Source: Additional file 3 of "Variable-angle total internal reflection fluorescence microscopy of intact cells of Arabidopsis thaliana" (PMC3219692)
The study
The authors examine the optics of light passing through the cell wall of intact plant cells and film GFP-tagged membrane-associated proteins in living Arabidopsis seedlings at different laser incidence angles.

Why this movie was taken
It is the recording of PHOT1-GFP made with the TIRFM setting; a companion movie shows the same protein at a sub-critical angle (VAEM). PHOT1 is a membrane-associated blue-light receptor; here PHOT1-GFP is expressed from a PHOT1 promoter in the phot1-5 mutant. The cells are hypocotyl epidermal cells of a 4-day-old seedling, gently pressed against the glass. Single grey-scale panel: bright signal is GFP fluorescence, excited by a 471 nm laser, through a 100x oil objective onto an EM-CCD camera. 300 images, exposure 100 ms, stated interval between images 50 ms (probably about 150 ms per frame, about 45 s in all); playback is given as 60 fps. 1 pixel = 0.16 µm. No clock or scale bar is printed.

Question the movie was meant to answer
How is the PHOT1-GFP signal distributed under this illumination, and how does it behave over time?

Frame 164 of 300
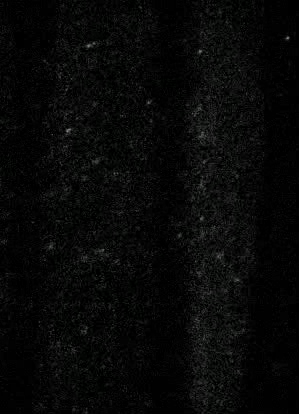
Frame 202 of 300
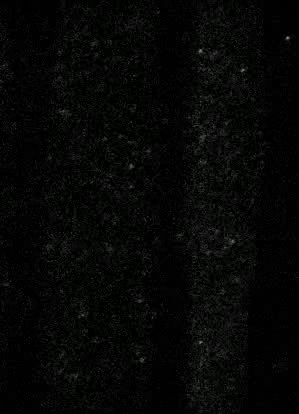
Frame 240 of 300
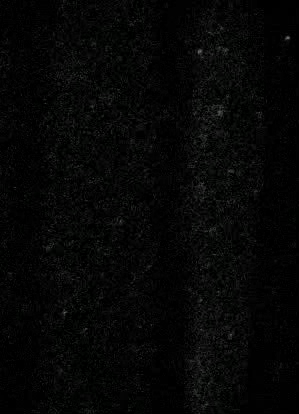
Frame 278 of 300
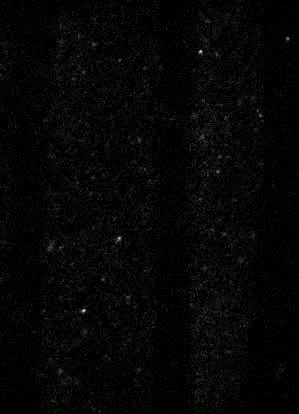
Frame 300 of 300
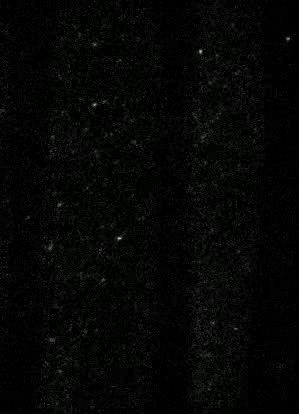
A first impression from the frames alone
PHOT1 foci become brighter and more numerous together near the end while the layer does not recover. Seen: the upper-edge focus is dim around frames 231-257 and bright again by 265-300, and many separate foci appear in both cells. The layer stays near its low level, and the spot beyond the narrower cell changes little in total signal. Established: blue light promotes PHOT1 clustering in other work. Inference: delayed light-driven clustering, GFP reactivation, delivery of unbleached receptor, or membrane moving closer to the glass are possible. Near-simultaneous onset in two cells fits a shared focus, contact or coding change at least as well.

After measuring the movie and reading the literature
Late spot brightening is mostly microscope refocusing
Near the end of this one film of a plant light-receptor, many glowing spots seem to appear together in two neighbouring cells, but at that moment the whole picture slides by about 0.14 micrometres and most spots that were already there get sharper, so most of the change is probably the view coming back into focus and it cannot be taken as receptors clustering.

What could not be tested comes first. There is one event in one film, with no record of focus height, no focus-locked repeat and no second PHOT1-GFP TIRFM film. Refocusing is inferred.

PHOT1-GFP forms a fading layer with bright foci in two hypocotyl cells. The first reader saw foci brighten and multiply late. That is right in 2 of 2 cells: counts fall to 37 per frame by 251-260, then reach 88. The right layer keeps fading; the left rises slightly.

The timing points to the microscope. At frame 260 the whole field makes its largest slide, 0.76 px, against at most 0.16 px otherwise. A spot beyond the two bright cells moves with them, at midpoint frame 261.8; the upper-edge focus brightens at 260.9 and the cells' counts rise at 261.6 and 263.0. Of 27 spots chosen before the event, 21 narrow and 16 do so by more than 2 standard errors, with 1 widening; total light rises in only 9. They mostly sharpen without gaining light. The upper-edge focus gains 1.72-fold in a small aperture but 1.25-fold in a wide one, as expected if spread light is regathered. Blurring late frames by 1.0-1.2 px returns right-cell counts to 14.1-11.2 (13.8 seen before) and left-cell counts to 17.6-13.4 (13.2 seen).

Several results do not fit a pure refocus. Blur leaves 3.5-5.1 of the brightest left foci per frame where 1.9 were seen. The outside spot narrows only from 1.27 to 1.17 px, too little for the count change unless defocus differs across the field, and the time of its narrowing is poorly fixed. Only 15 of 30 late foci positions in the left cell and 6 of 30 in the right clearly exceed random just before, so many are not shown to have existed already. Of 11 spots chosen early, 9 gain light. A small change in wall-glass contact, on which the paper says the field depends, could explain these; so could a minor real gathering of receptor. Neither is tested.

The 2 usable comparison films, both CLC-GFP, show no such rise; one has a 0.35 px step without one. The paper presents this movie only as blinking, and Figure 3C is one still. Light-driven phot1 clustering is known, as a review describes, but this event is not evidence for it. Spot counts and bleaching curves from this film should stop at about frame 257 or be corrected for focus.

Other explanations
1. Contact or evanescent-field change with the same shift: a likely contributor; as main cause about 10%. For: A's residual gain, left-layer rise. Against: right layer falls; total light rises in only 9 of 27 pre-chosen spots.
2. Blue-light PHOT1 clustering as main cause of the joint onset: about 2%. For: known clustering within about 2 min of blue light (PMC7242014); excess of bright left foci over the blur model; many late positions not shown occupied earlier. Against: onset coincides with the largest field shift of the film, and the outside spot shares it. Compaction of foci could itself narrow in-cell spots, so their narrowing alone does not exclude it.
3. Delivery of unbleached receptor or GFP reactivation: about 2%. For: left excess. Against: neither predicts the shift; light falls or is unchanged in most pre-chosen spots.
4. Coding, exposure or gain change: under 1%. Against: outside spot amplitude flat, gap and background keep falling, 15-frame difference spikes run through the whole film.

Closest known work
Nearest opened: PMC7242014 (review, read by keyword) describing Xue et al. 2018 (not opened): phot1-GFP dimerises and clusters in sterol-rich microdomains after blue light, partly by VA-TIRFM. Same protein and method; differs in that here onset coincides with a field shift and sharpening. PMC3219692 (source, opened): same movie, blinking only. PMC5853057 (opened by keyword): incident angle and out-of-focus structures affect foci in VAEM; no refocus step in the passages returned. PMC4285862 (not opened): general TIRF guide. That refocusing raises spot counts is established microscopy knowledge; I did not find a paper on this exact case. Nothing is left as new except a warning about this film.

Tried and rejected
Coding or gain change rejected. First blur test averaged 3 frames, which alone lowered counts (left 38.5 to 28.5), so it overstated the match; redone without averaging. First occupancy test ignored the field shift and compared only group means (p 0.007 or lower); redone per focus with weaker results. A check stacks: chosen before the event, light is unchanged or falls and sharpening is uneven (right 1.62 to 1.61-1.67 px); chosen after it, light rises by selection. Spots chosen after the event in a check (28): 21 narrower, light up in 18, a selection bias opposite to the pre-chosen set. The upward-shift counts (26 of 27) are not used, because matching already required a displacement near 0.85 px. Spots chosen at frames 91-110 (11): 9 narrower, light up in 9, which goes against pure refocusing but is a small set that excludes spots lost by then. One registration call failed and was redone; one stack fit failed (left, frames 1-20).

